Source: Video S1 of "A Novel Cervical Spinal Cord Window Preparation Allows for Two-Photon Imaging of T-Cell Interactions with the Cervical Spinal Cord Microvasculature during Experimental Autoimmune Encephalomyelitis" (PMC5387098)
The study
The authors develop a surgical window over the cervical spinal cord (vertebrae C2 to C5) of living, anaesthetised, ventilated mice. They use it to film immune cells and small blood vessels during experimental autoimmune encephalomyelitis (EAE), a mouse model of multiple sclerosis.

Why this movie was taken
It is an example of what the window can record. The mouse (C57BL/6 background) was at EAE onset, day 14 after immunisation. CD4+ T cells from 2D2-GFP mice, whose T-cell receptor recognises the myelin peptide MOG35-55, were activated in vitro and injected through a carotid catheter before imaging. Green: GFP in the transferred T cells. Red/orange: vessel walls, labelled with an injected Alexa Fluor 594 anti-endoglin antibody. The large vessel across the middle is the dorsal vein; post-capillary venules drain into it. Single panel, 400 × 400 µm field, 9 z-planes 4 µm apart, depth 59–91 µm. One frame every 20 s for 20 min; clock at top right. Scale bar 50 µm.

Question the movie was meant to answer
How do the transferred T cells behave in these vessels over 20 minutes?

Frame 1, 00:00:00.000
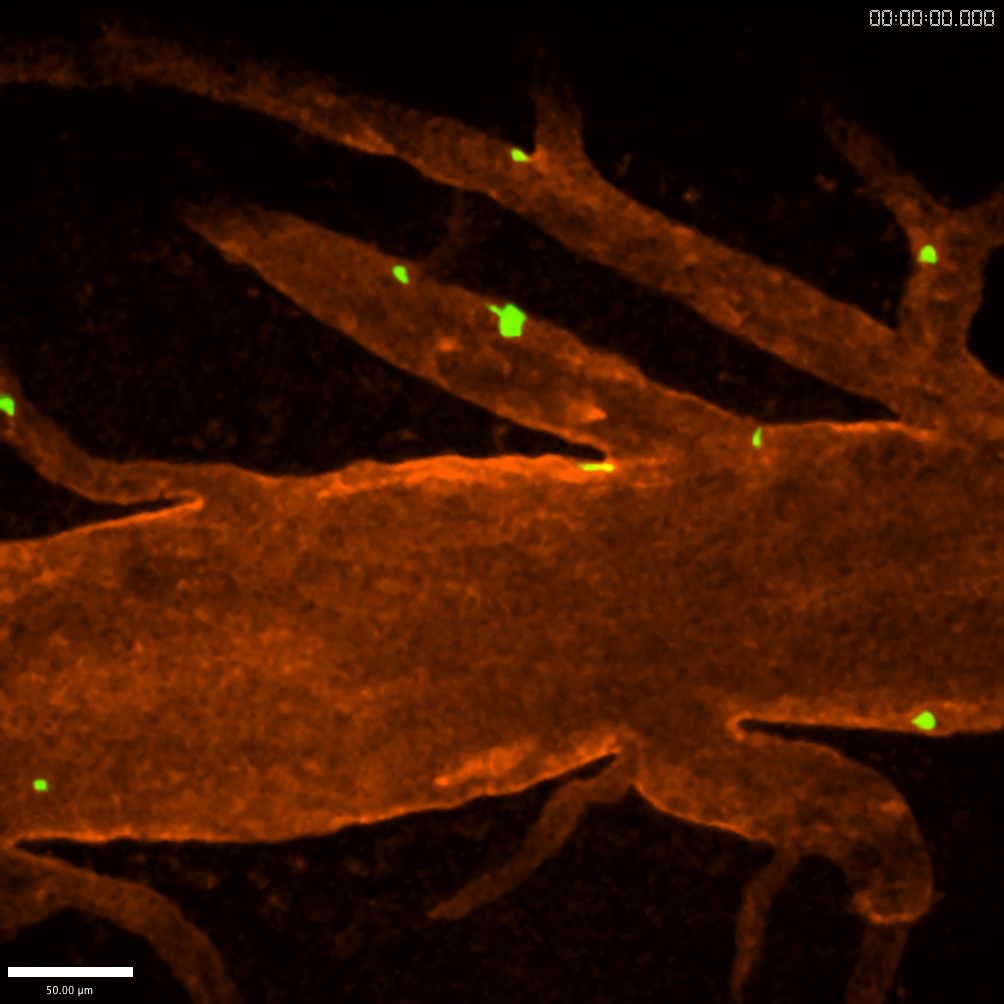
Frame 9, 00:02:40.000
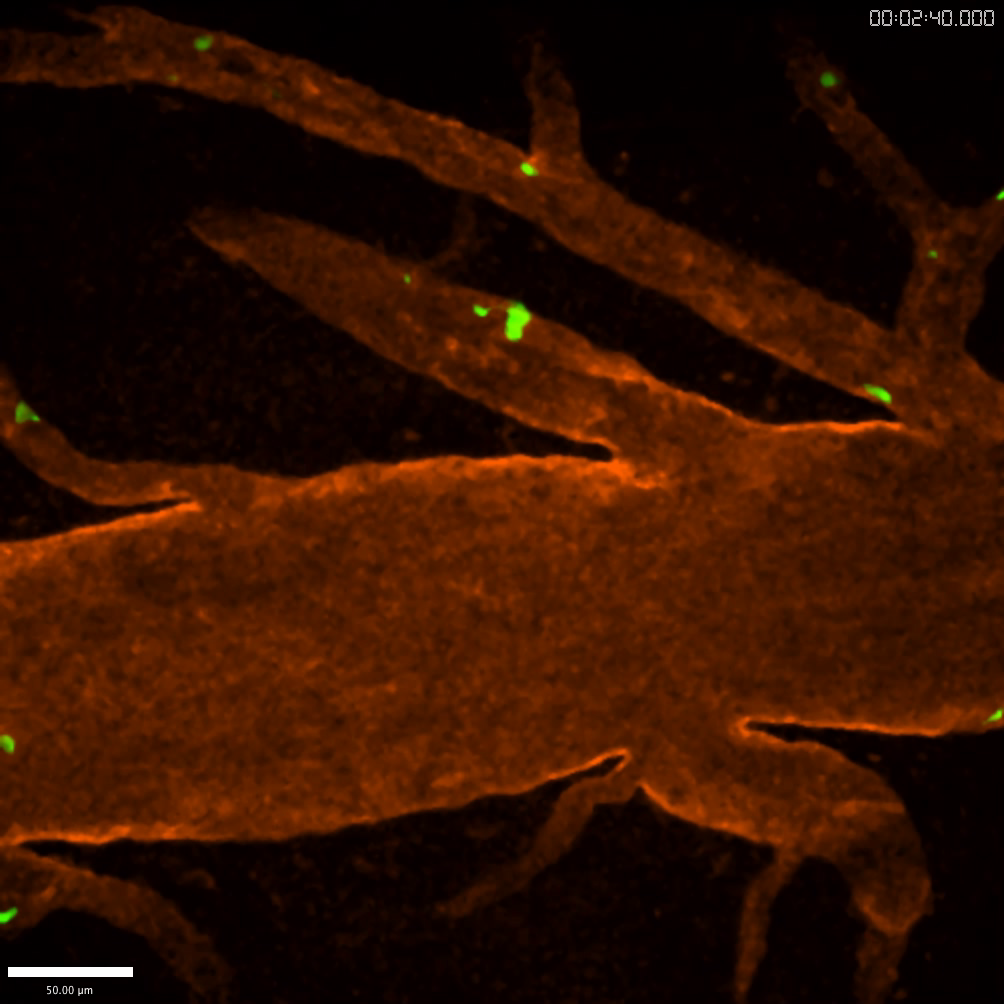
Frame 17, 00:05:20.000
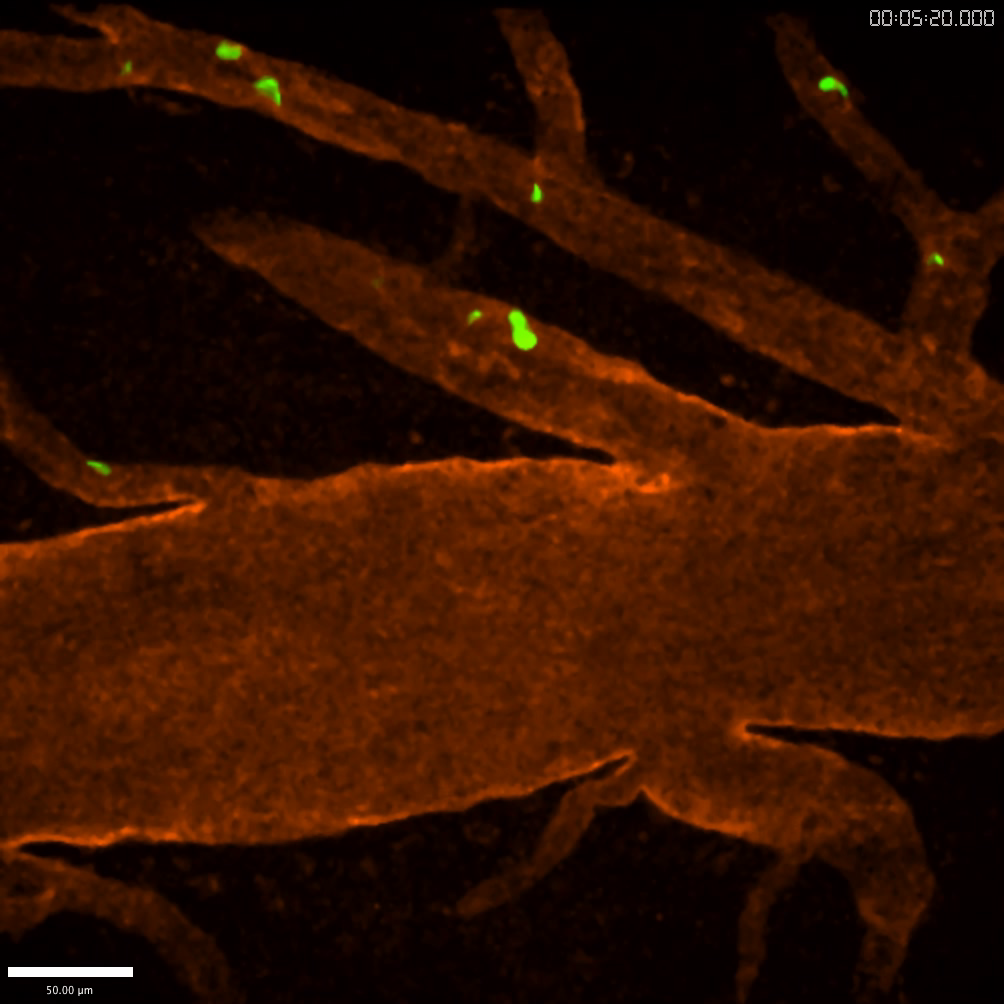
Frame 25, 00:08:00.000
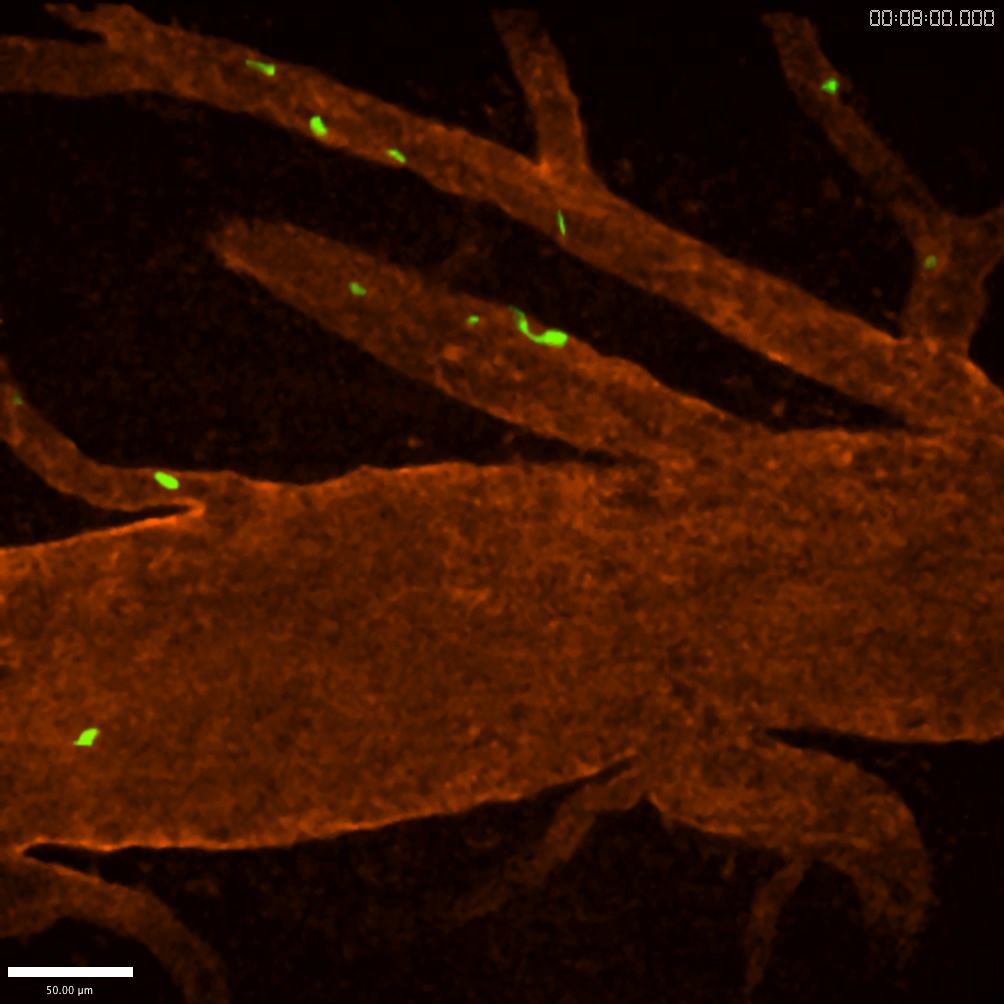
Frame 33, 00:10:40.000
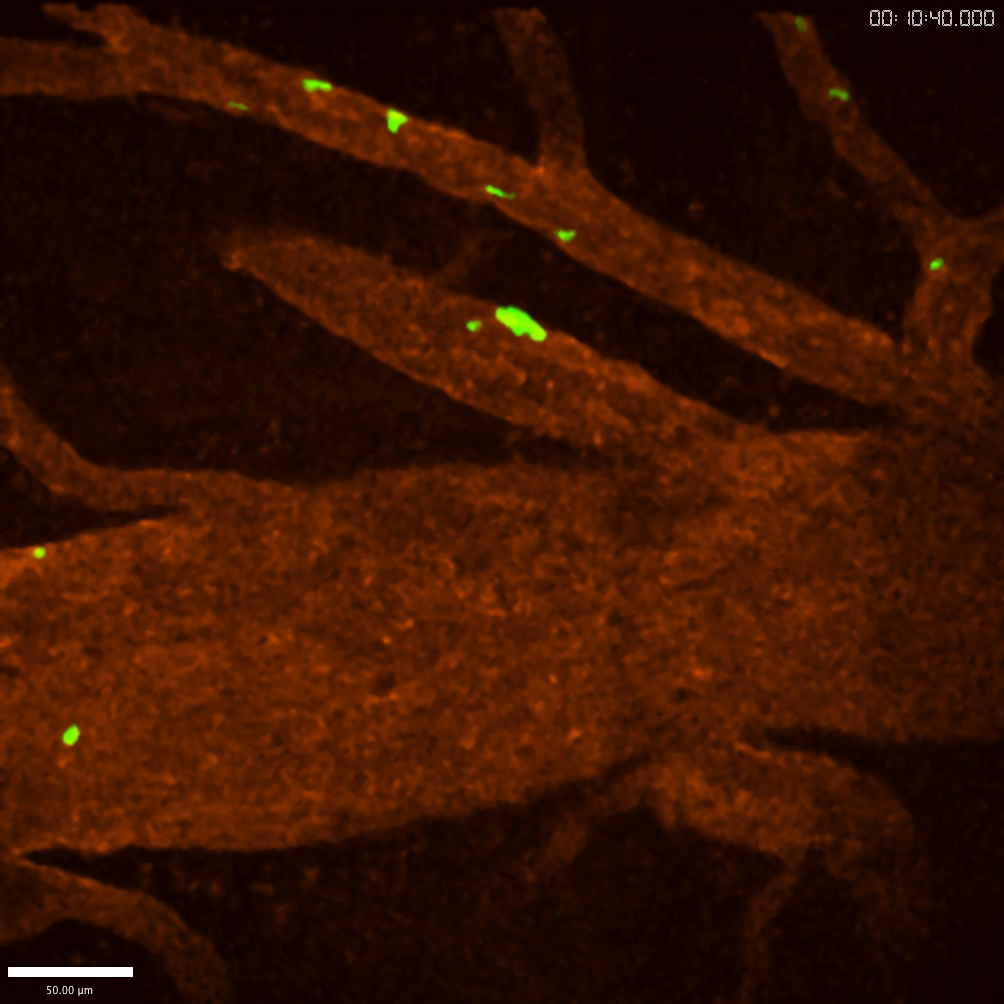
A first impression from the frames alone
The anchored signal repeatedly becomes two-lobed, extends and withdraws: repeated T-cell contact or incomplete wall crossing. Seen: from 05:00 to 06:40 the signal has two lobes with a narrow waist. It stretches by 08:00, shows two bodies at 08:20-09:00, merges by 09:40, sends a tapered front along the wall at 13:00-14:00 and pulls it back by 14:40-15:20, always near one anchor. Established: a T cell squeezing through endothelium can take an hourglass shape, and activated T cells can adhere to each other through LFA-1 and ICAM-1. Inference: two T cells in contact is favoured by the clear gap, but part of one cell could be beneath the endothelium and the waist could mark a pore. The projection cannot show which lobe is luminal. Reshaping around one fixed point for about 15 minutes could mark a preferred exit site or a contact with an unlabelled perivascular antigen-presenting cell.

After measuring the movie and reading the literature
T-cell clump lingers at a possible exit
At one spot inside a spinal-cord vein, a clump of immune-cell signal stretched, split and rejoined for 15 minutes, and another movie of the same veins shows a similar clump at nearly that spot lying mostly outside the vessel, so this one spot may be where cells got out, although the crossing from inside to outside was not filmed in full.

What could not be tested comes first. There are no depth views or acquisition times, the paper does not say whether S1 and S7 come from one mouse, and I did not compare the fate of the other arrest sites. No crossing of this object is filmed from its start. The account below concerns one site in one pair of movies.

The paper presents this object as an arrested T cell (Fig 5). The pixels show more. For 15 min a bright GFP body sits at the upper wall of the middle venule. After drift correction its rear stays within about 11 um, while its downstream front reaches 30-33 um, returns to about 20 um, reaches 32 um again and withdraws. Two bodies with a gap appear in four successive frames, f26-29, and rejoin at f30. Depth flicker explains part of the f16 waist, and f21 carries a stale red image, but neither explains the gap or both cycles.

Several cells is the better reading, at about 70%. The median footprint is 117 um2, while none of 218 other blob detections exceeds 86 um2. Against this, the area drops to 44-74 um2 in 5 of 47 frames, and a cell of the paper's stated 10-12 um could cover up to 113 um2. A small satellite, tied by a thin thread early on, was missed by the first reader.

Wall crossing is not seen within S1: at most 3% of the object lies beyond the fitted wall in 16 of 16 sampled frames. Video S7, shown in the paper as a separate example of diapedesis, has the same vessels (correlation 0.91). Within about 10-15 um of the same position it shows a multi-lobed object at least 60% outside the wall in 11 of 11 sampled frames. It is 67% outside from the first frame. A prong inside the outline shrinks early, but the red-share measure is uneven and the red label fades. The second body, free in 6 of 44 frames, is small and may be a fragment.

I therefore give about 60% to the site being an exit site and about 50% to the cells being the same ones. S1 before S7 is likely but inferred: cell counts fit either order. S7 also reaches deeper (112 against 91 um), so outside cells could have been missed in S1. What anchors the cells, whether they adhere to each other, and whether one opens the way for another are all untested.

Exit hotspots are reported for neutrophils, and tricellular junctions for T cells in vitro (not opened). This is at most a new case of a known kind. The original stacks and their acquisition times would settle it.

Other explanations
1. One stretched or partly crossed T cell, the waist possibly a pore (about 25%). For: single-cell area in 5 of 47 frames, paper's 10-12 um cell size, thin bridge in f25. Against: 4-frame gap, median area, at most 3% outside the wall in 16 of 16 S1 frames. Crossing up or down in z is not excluded.

2. Luminal clump unrelated to the S7 cells; nearby crossing by chance (about 25%). For: unknown interval, 10-15 um offset, only 1 site compared, many cells present. Against: a large multi-lobed object near the same spot in both movies.

3. Cells already outside during S1 but not recorded (about 10%): S1 covers 59-91 um and S7 60-112 um depth.

4. S7 came before S1 (about 20%). Then either different cells later arrested there, or, much less likely (under 5%), re-entry.

5. Unlabelled perivascular cell anchoring the T cells: no label, not testable; compatible with the best explanation.

6. Pure focus or display artefact (under 5%): explains flicker and f16, not the gap or 2 front cycles.

Rivals overlap and do not sum to one.

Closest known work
Nearest paper opened: PMC5387098 (the source, the only paper opened). Same: arrest of this object (S1, Fig 5) and diapedesis in S7. Left as new: the shared field of S1 and S7, the splitting and rejoining at the arrest site, and the near-coincidence of that site with extravascular cells, all n=1.

Not opened, search openings only (an attempt to open PMC6456621 failed at the call limit), so these are leads:
- PMC6456621: neutrophil extravasation hotspots I and II in vivo.
- PMC8437435, PMC9827561, PMC10503216: endothelial transmigration hotspots.
- PMC10407253: primary adhered neutrophils promote secondary transmigration.
- PMC8121105: tricellular junctions as sites of T-cell diapedesis, in vitro; same cell type and barrier.
6 searches found no paper on a T-cell cluster leaving one spinal-cord venule spot in EAE; the search covers openly licensed titles and abstracts only.

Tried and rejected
First area measurement cropped off the top of the object; redone. The f16 waist is not used alone, because the signal dimmed. f21 treated with caution (stale red and clock). Disappearance at f48 rejected as departure: focus loss, nothing in boosted frames. Fig 5 haze at 16:00 and 19:00 rejected as evidence of exit: similar haze elsewhere. Cell counts rejected as proof of order: they fit both. The red-share fall in S7 is downgraded: not steady and red fades. The bridge measure is noisy. The S7 second body is not claimed as a whole cell. Protrusions of 1-2 um are not interpreted, given fit residuals up to 4.6 um.

